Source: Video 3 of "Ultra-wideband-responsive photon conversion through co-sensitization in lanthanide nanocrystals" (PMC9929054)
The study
The authors make layered nanocrystals in which holmium and neodymium absorb light, ytterbium passes on the energy, and erbium emits in the visible and near infrared (1527 nm). They test whether sources other than high-energy lasers, such as a white LED, can be used to excite them for imaging.

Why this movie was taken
It is one of three whole-body angiography recordings differing in the light source (808-nm laser, white LED, 980-nm laser). This one uses the white LED, about 0.12 W per square cm. An anaesthetised 8-week-old female Balb/c mouse, with abdomen and leg hair removed, received polymer-coated erbium nanocrystals (Er-PP, about 50 mg/kg) intravenously. An InGaAs camera with a 1500-nm long-pass filter recorded the emission; cyan is presumably pseudocolour, brighter meaning more signal. Single panel. The printed clock runs from 00:00 to 05:57, read as min:s; how its zero relates to the injection is not stated. No scale bar.

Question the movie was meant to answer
Under white-LED excitation, where in the body is probe signal detected, and how does it change over time?

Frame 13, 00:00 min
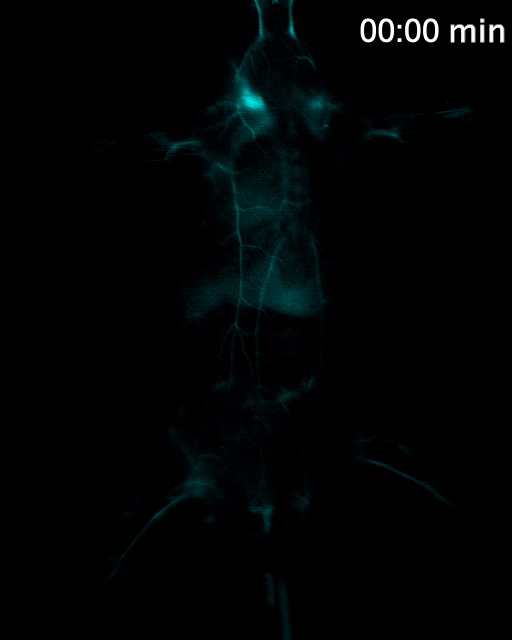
The system is a mouse's circulation, traced by Er-PP nanocrystals carried in its plasma. Blood leaves the heart through arteries, crosses capillary beds and returns through veins; in the liver it percolates through leaky sinusoids lined by Kupffer cells, macrophages that are known to strip many injected nanoparticles from blood. Signal therefore reports where probe is, weighted toward shallow vessels because overlying tissue absorbs and scatters both the excitation and the 1527-nm emission. The movie asks whether white-LED light suffices to map this, and whether probe shifts from vessels to clearing organs.

At clock zero the probe is already systemic, so this is not a pre-injection baseline. It fills vessels of the neck, all four limbs and tail base, and long branching vessels of the chest and abdominal wall, probably thoracoepigastric and epigastric. The strongest signal lies near one collarbone, probably where jugular and subclavian veins converge; its weaker counterpart may simply lie deeper. A diffuse band below the ribs fits the liver, with the gut region below mostly dark. That hepatic glow could be blood pooled in sinusoids, early Kupffer capture, or both; a single frame cannot separate them, nor distinguish arteries from veins by filling order.

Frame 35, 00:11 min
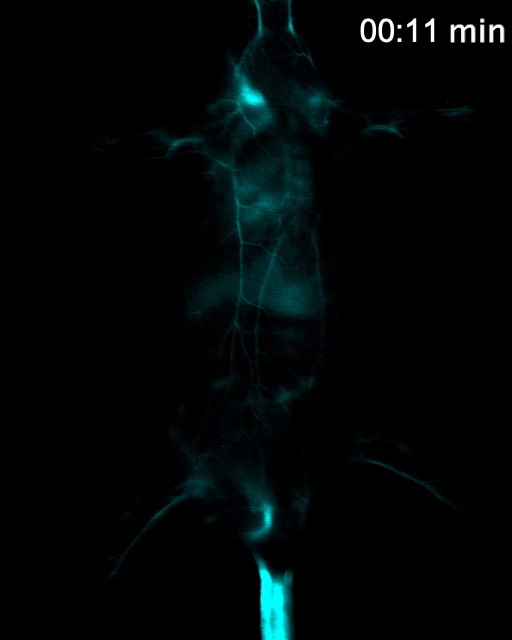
Fresh probe is now entering through the tail and travelling headward with venous blood, so this interval probably captures a tail-vein injection. Two parallel tail vessels, probably the lateral tail veins, are faint until about 4 s and then brighten abruptly at 5 s. A curved vessel at the tail base starts to fill at 7 s and is bright by 8 s. The tail stays intensely bright through 11 s, suggesting continued infusion or slow washout.

The mid-chest then brightens, slightly from about 8 s and clearly by 11 s, consistent with probe reaching the heart and lungs a few seconds after it entered. The caudal vena cava probably carries it there but lies too deep in the abdomen to be seen clearly.

The long trunk vessels and the liver gain only about a fifth by 11 s and the limb vessels remain faint, so little of the new probe has reached them. The collarbone focus begins to rise only at the end. Faint bands below the liver may be early visceral perfusion. This refines the first note: the initial vascular signal probably reflects an earlier dose, or the first part of a staged injection, with time zero preceding this added bolus.

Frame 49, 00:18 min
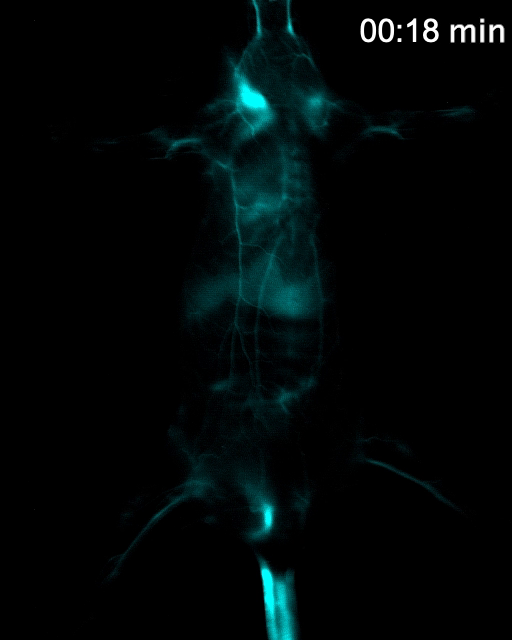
The added bolus is leaving the tail and spreading through the systemic circulation. The tail veins, nearly uniformly bright at 11 s, dim unevenly by 18 s, so infusion has probably slowed or stopped and blood is flushing the probe out. The vessel at the tail base is still brightening as that probe passes through it.

The mid-chest signal peaks at about 13 s, dips slightly and then holds, as a first pass through the heart and lungs would do. Over the same seconds a vessel beside the breastbone and its rib-spaced side branches emerge, probably the internal thoracic and intercostal vessels. Their appearance fits probe crossing the lungs and leaving the left heart, though arteries and companion veins cannot be separated here.

The collarbone focus climbs until about 18 s and now saturates in part, while its weaker counterpart gains about three quarters, consistent with venous return or local tissue perfusion. The liver rises by about half, which within seconds points to incoming blood more than Kupffer capture. Limb vessels change little.

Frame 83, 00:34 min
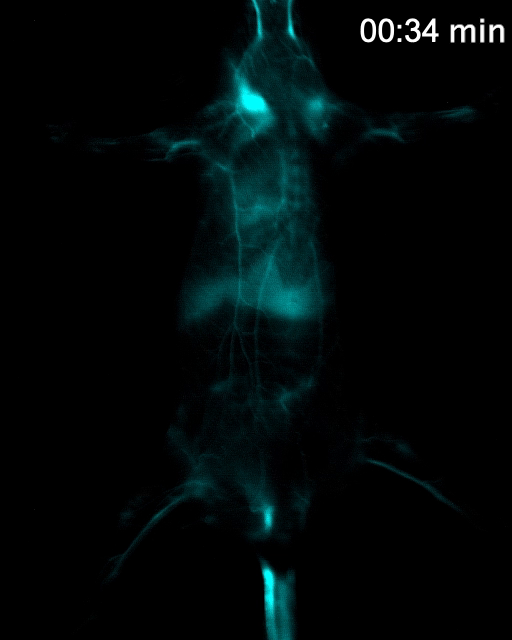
The probe is mixing through the circulation, while the liver gains relative to the superficial trunk vessels. The tail-base vessel peaks at about 20 s and then dims with the tail veins, one of which loses about half its signal while its neighbour stays much brighter, so the injection route is being flushed unevenly. Mouse blood is known to recirculate within several seconds, so the dose has probably made more than one circuit.

The liver brightens gradually, by more than a third near the midline, and its lower edge stands out against the darker gut. The chest and trunk gain a faint haze, consistent with probe filling small vessels too fine to resolve. The paired vessels at the head end brighten by more than half and the forelimbs also begin to rise, but the large abdominal-wall and hindlimb vessels do not gain comparably. The liver's rise could reflect sinusoidal filling, including delayed portal blood from the gut, with early Kupffer capture added; retention as vessels fade would favour capture.

The chest's fine branches soften at 34 s while the hindlimbs stay sharp, so breathing probably moved the chest rather than vessels emptying. The saturated collarbone focus cannot show further change.

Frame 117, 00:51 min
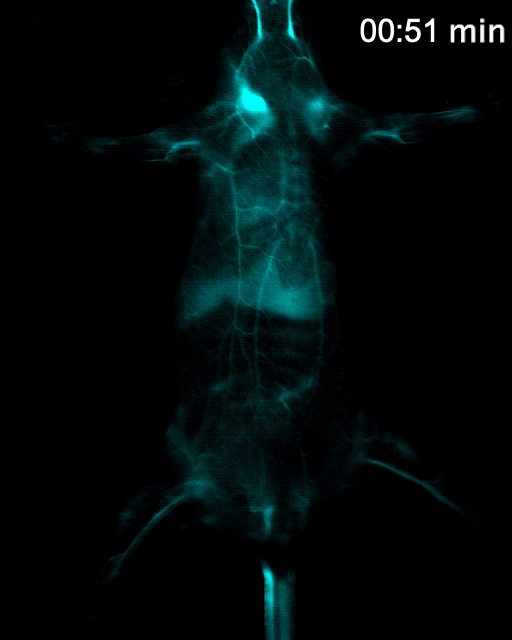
The circulation is now carrying probe into the slower head and limb beds while the injection route drains. The paired vessels at the head end brighten by about a third and the forelimb vessels by about half, and the hindlimb vessels begin to rise from a faint level. These beds lag the chest and liver, probably because labelled blood takes longer to reach and mix through the extremities of an anaesthetised mouse. The weaker collarbone focus also gains; the stronger one is partly saturated, so its apparent steadiness says little.

The liver nearly stops rising near the midline and gains only slightly toward one flank. That plateau favours sinusoids having filled with labelled blood as the main cause of its earlier gain; slow Kupffer capture remains possible but is not resolved here.

The vessel at the tail base dims by about a third, so its short side branch now stands out less overpowered. Both tail veins lose about a quarter of their signal, so the brighter one keeps its lead. Residual probe near the puncture or sluggish flow could explain that lead.

Fine chest and abdominal-wall vessels were crisp again within about a second of softening at 34 s, which supports breathing motion rather than vessels emptying and refilling.

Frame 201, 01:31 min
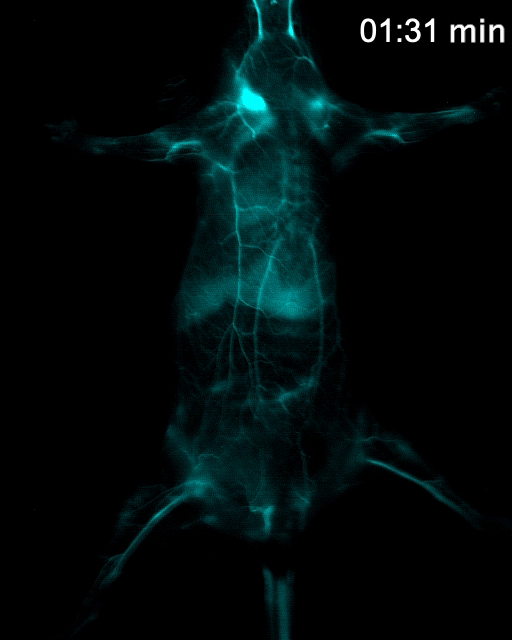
The circulation is still shifting signal toward the skin and limbs while the injection route clears. The previously brighter tail vein fades past its neighbour by about 1:12 and is clearly the dimmer of the two by 1:31, which argues against a large lasting deposit in the visible tail segment.

Meanwhile, both hindlimb vessels nearly double in signal and can be followed farther toward the feet, with fine side branches emerging. Forelimb and abdominal-wall vessels also stand out more, and their finer branches become traceable. The liver does not rise with them: it peaks slightly at about 1:10 and by 1:31 is back near its level at 51 s, so neither a uniform gain in signal nor dominant Kupffer capture explains the pattern. Delayed mixing into slowly perfused skin and limb beds could produce it. Widening of superficial vessels under anaesthesia or lamp warming could add, although hind-paw skin flow in mice showed no significant change over time under maintained isoflurane (PMC3878498), and the anaesthetic used here is not stated. Vessel width is not resolved well enough to choose.

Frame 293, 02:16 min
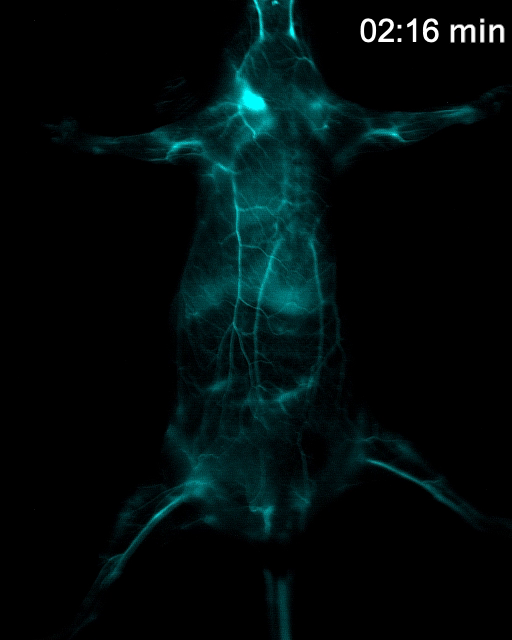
Labelled blood is weighted further toward the body wall and limbs, while the liver loses signal. The hepatic band fades gradually, by about a seventh near the midline, and from about 2:00 its lower edge there begins to retreat headward relative to the abdominal-wall vessels. A rounded outline with fine vessels starts to show just below it, possibly stomach wall or a gut loop. Abdominal-wall vessels brighten, a branching vessel along one flank becomes easier to follow, and limb vessels gain by about a quarter to a third. Loss of probe or weaker illumination is therefore unlikely to explain the liver's decline.

Net Kupffer capture should make the liver hold or gain signal, so sinusoidal blood probably still dominates there. The moving edge suggests that the liver is shifting beneath the body wall, perhaps displaced by neighbouring viscera; a smaller hepatic blood volume could add to the loss.

The weaker collarbone focus dims by about a fifth. The stronger one is saturated at its centre, but its unsaturated rim holds, so the two sides probably do not drain or retain probe alike. The tail veins change little, consistent with injection-route washout being nearly finished.

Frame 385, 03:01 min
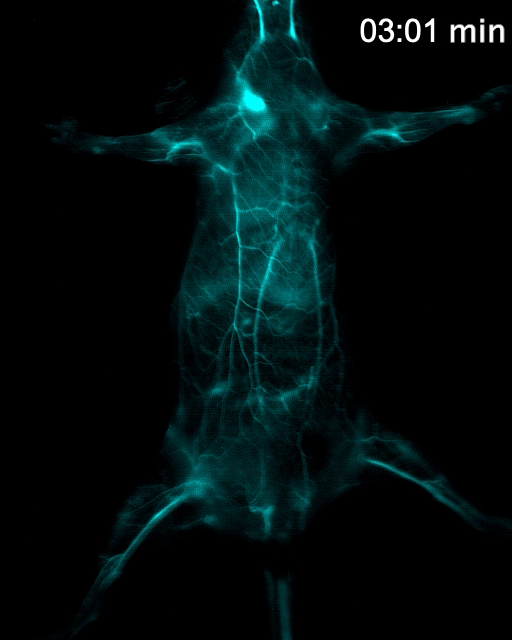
The liver keeps losing signal relative to the body wall, by about a fifth near the midline, and its lower edge there continues to retreat headward. By 3:01 the band is faint enough that the overlying abdominal-wall vessels stand out. These vessels gain slightly and the limb vessels still brighten by about a fifth to a third, while the mid-chest holds. Continued loss over about a minute makes a single breath a poor explanation. The moving edge favours a liver shifting position or depth; a falling hepatic blood volume could contribute. Kupffer capture may be under way, but it is not winning in the visible signal.

Below the liver, the viscera are shifting. A small spot emerges from about 2:45, is distinct by 2:55 and persists. Beside it, a rounded fan of fine vessels becomes clear where the liver has withdrawn, possibly stomach wall or a gut loop. A bright band in the lower abdomen lengthens headward at one end. Perfused viscera moving toward the body wall, probably by peristalsis, could explain these changes. Bile excretion is less likely this early, and the frames do not show probe inside the gut lumen.

The collarbone asymmetry persists, and the tail changes little.

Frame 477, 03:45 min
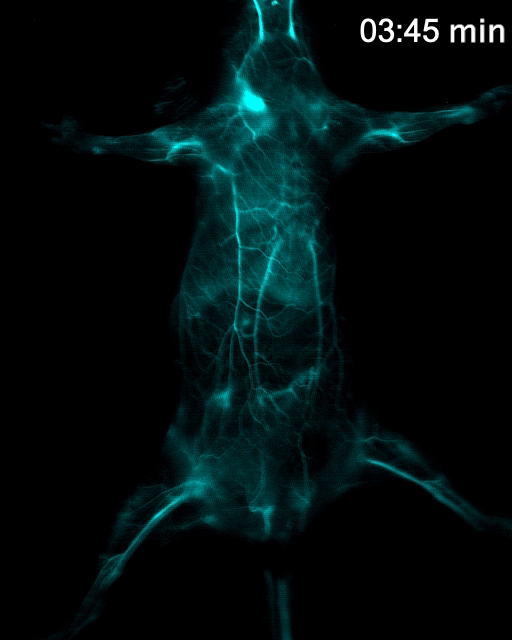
The gut is still moving beneath an otherwise nearly steady circulation. On one side of the lower abdomen, a streak of labelled tissue gradually brightens and thickens into a compact patch. Across the midline, the neighbouring band narrows and loses its downward projection, and fine branches beneath it become clearer. These opposite, local changes over tens of seconds fit perfused bowel loops and their mesentery sliding or contracting, probably by peristalsis, which alters how near the body wall they lie. Local changes in gut blood flow could contribute; probe leaking or being excreted would not readily explain signal falling next door.

The liver dims slightly further, and the faint viscera just below it also fade, while the small spot there persists. Trunk and hindlimb vessels, the collarbone focus and the tail hold nearly steady, so most probe evidently still circulates, with no visible net hepatic accumulation.

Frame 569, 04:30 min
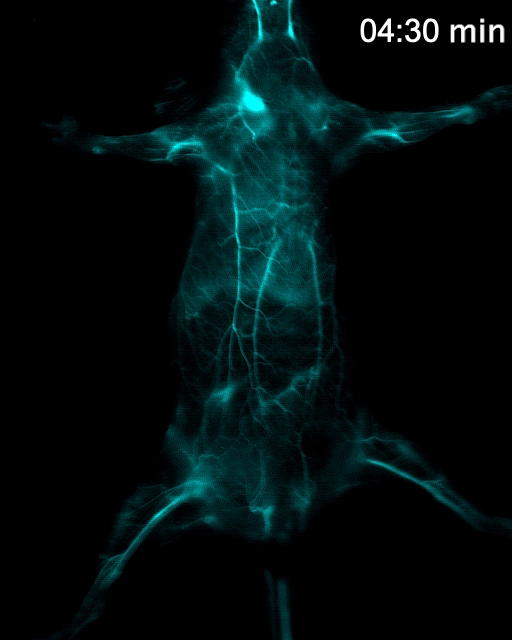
The gut keeps moving beneath a nearly steady circulation, and the small spot just below the liver now sinks from view. It starts to fade soon after 3:45, has lost about half its contrast by 4:15 and keeps only about a third at 4:30, as the faint viscera around it also become indistinct. A lasting leak or trapped deposit should have persisted, so a perfused loop or mesenteric vessel moving deeper, or briefly losing blood, is likelier. Lower down, the compact patch enlarges and stretches into an oblique streak, while the band across the midline thins and straightens into a diagonal. One gains as the other thins, which again favours bowel and mesentery sliding over probe clearance.

The liver reaches its lowest signal near the midline at about 4:00, then begins a slight recovery with a sharpening lower edge, while its flank side dims a little further. Its decline has therefore ended unevenly. The main trunk, limb and neck vessels, collarbone focus and tail hold nearly steady. More than four minutes in, much of the probe evidently still circulates, with no clear hepatic build-up.

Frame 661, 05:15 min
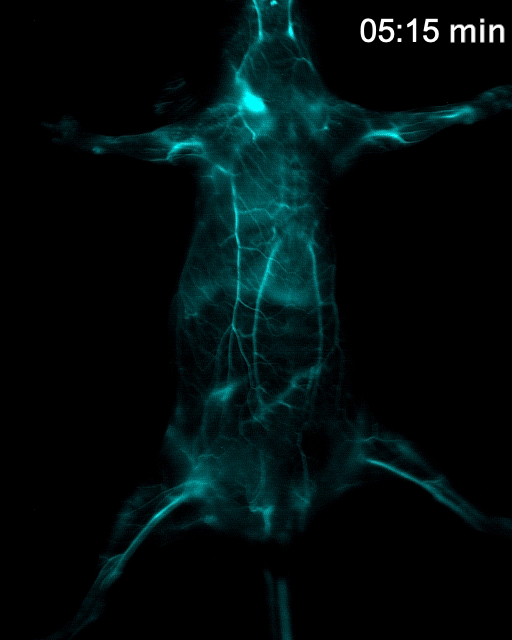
The circulation is now close to a steady state, with labelled blood still filling the same vessels and the liver regaining some signal near the midline. The hepatic band there brightens by about a tenth and its lower edge sharpens against the gut, while the flank side stays level. A uniform change in probe level or illumination would not produce this uneven pattern. The liver or its blood volume may be shifting back, and slow Kupffer capture could add to the gain; the frames cannot separate them.

The gut remains the main moving part. The last trace of the small spot below the liver disappears. In the lower abdomen, the oblique streak keeps its brightness while changing shape slightly, and the diagonal band across the midline becomes narrower and straighter, consistent with bowel and mesentery still sliding.

Most limb and body-wall vessels, the collarbone focus and the tail change little, but vessels at one wrist brighten by about a quarter, a local change in filling or limb position rather than a systemic one. Vessels this bright after more than five minutes indicate that much of the probe still circulates, although this short interval cannot give a clearance half-life.

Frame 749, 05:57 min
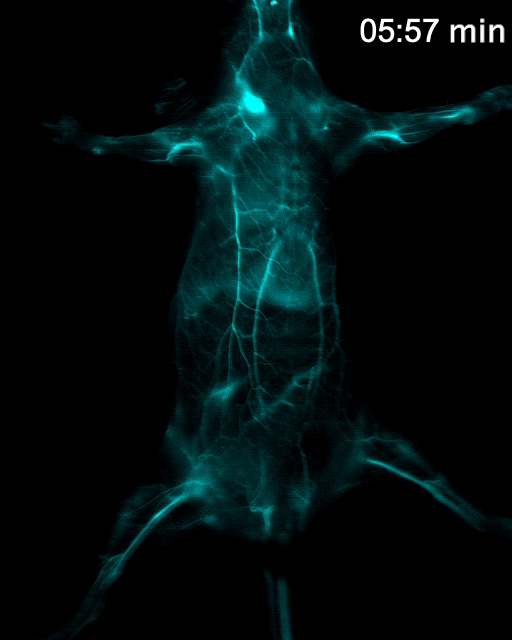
The circulation holds its near-steady state to the end of the recording. Probe still fills the same neck, limb, chest and abdominal-wall vessels, with fine branches traceable and no spreading haze around them, so the nanocrystals appear to stay largely inside vessels over these minutes. The liver is the exception: its band near the midline gains about another tenth and keeps a sharp lower edge, while the flank side changes little. Since superficial vessels stay level, the gain is local to the liver. Its position or blood volume recovering would explain it, and slow Kupffer capture, known to continue over hours for many nanoparticles, could contribute. The bowel is quieter, with the oblique streak and diagonal band nearly unchanged.

The collarbone focus also persists, but it is bright enough to be saturated in the display, so its apparent steadiness cannot rule out slow drainage or accumulation there.

White-LED excitation therefore detects mainly superficial vessels plus liver and shifting viscera. The main changes were bolus transit and mixing, slow filling of limbs and skin, a dip and partial recovery of liver signal, and gut movement, with no clear vascular clearance.

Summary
Er-PP nanocrystals travel in plasma, so signal shows where labelled blood lies close enough to the skin to be detected. At 00:00 probe already filled vessels of the neck, limbs and trunk, and the liver. A bolus, probably injected through a tail vein, brightened the tail at about 5 s and the mid-chest from 8 s, with a first-pass peak near 13 s. By 18–34 s it had spread through chest-wall vessels and liver sinusoids, while the tail began clearing. Head-end and forelimb vessels followed, then hindlimb and skin vessels, which kept brightening until about 03:15–03:45. The liver peaked near 01:10, fell to about half by 04:00 near the midline, and regained roughly a quarter of its low value by 05:57. Its lower edge there retreated headward between about 02:00 and 03:45 and did not return, so a change in liver position probably contributed. Bowel and mesentery probably moved, mainly between about 02:45 and 05:15. Superficial vessels remained bright throughout.

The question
The movie answers this partly. Signal is clear in neck, limb, chest- and abdominal-wall vessels, the tail, a focus near one collarbone, the liver, and probably gut. The new bolus appears first along the injection route (00:34 still shows the bright tail vein), then in chest and liver, then more slowly in limb and body-wall vessels (02:16 to 03:45), where it persists to 05:57. Liver signal peaks near 01:10, is lowest near 04:00 and partly recovers. No vascular clearance is evident. The movie lacks a pre-injection baseline, and deep organs are underrepresented. Arteries and veins, or blood pooling and Kupffer uptake, cannot be separated. The companion laser recordings show the same vessel groups, but different mice and injection timing prevent ranking the light sources.

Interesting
1. The liver dims while skin and limb vessels brighten, then partly recovers. The slow limb rise also occurs in both laser recordings, so it is probably ordinary delayed filling rather than LED warming. The liver dip does not: there the liver holds or rises. The retreating edge suggests that this mouse's liver shifted, perhaps displaced by viscera; altered hepatic blood volume is possible. Warming is a weak explanation, since in sevoflurane-anaesthetised rats hepatic flow is maintained up to 39.5 °C (PMC5474235). Track liver position by ultrasound and hepatic flow by Doppler.

2. The collarbone focus stays intense while its opposite counterpart rises until about 01:10 and dims by a fifth at 02:16. Paired foci appear at this level in all three mice, early after injection, so they are probably normal anatomy, such as a large venous junction or a richly perfused tissue, rather than probe retained from an earlier dose. The asymmetry is certain; its meaning is not, because the bright side is partly saturated. Use shorter exposures, several mice, and dissection with erbium measurement.

3. Lower-abdominal streaks reshape over tens of seconds, and a small spot below the liver comes and goes (about 02:45 to 05:10, mostly faded by 04:30). Bowel motility is likely, with moderate confidence; local flow changes are possible. Compare with ultrasound and an antispasmodic, and check gut contents for erbium to exclude excretion.

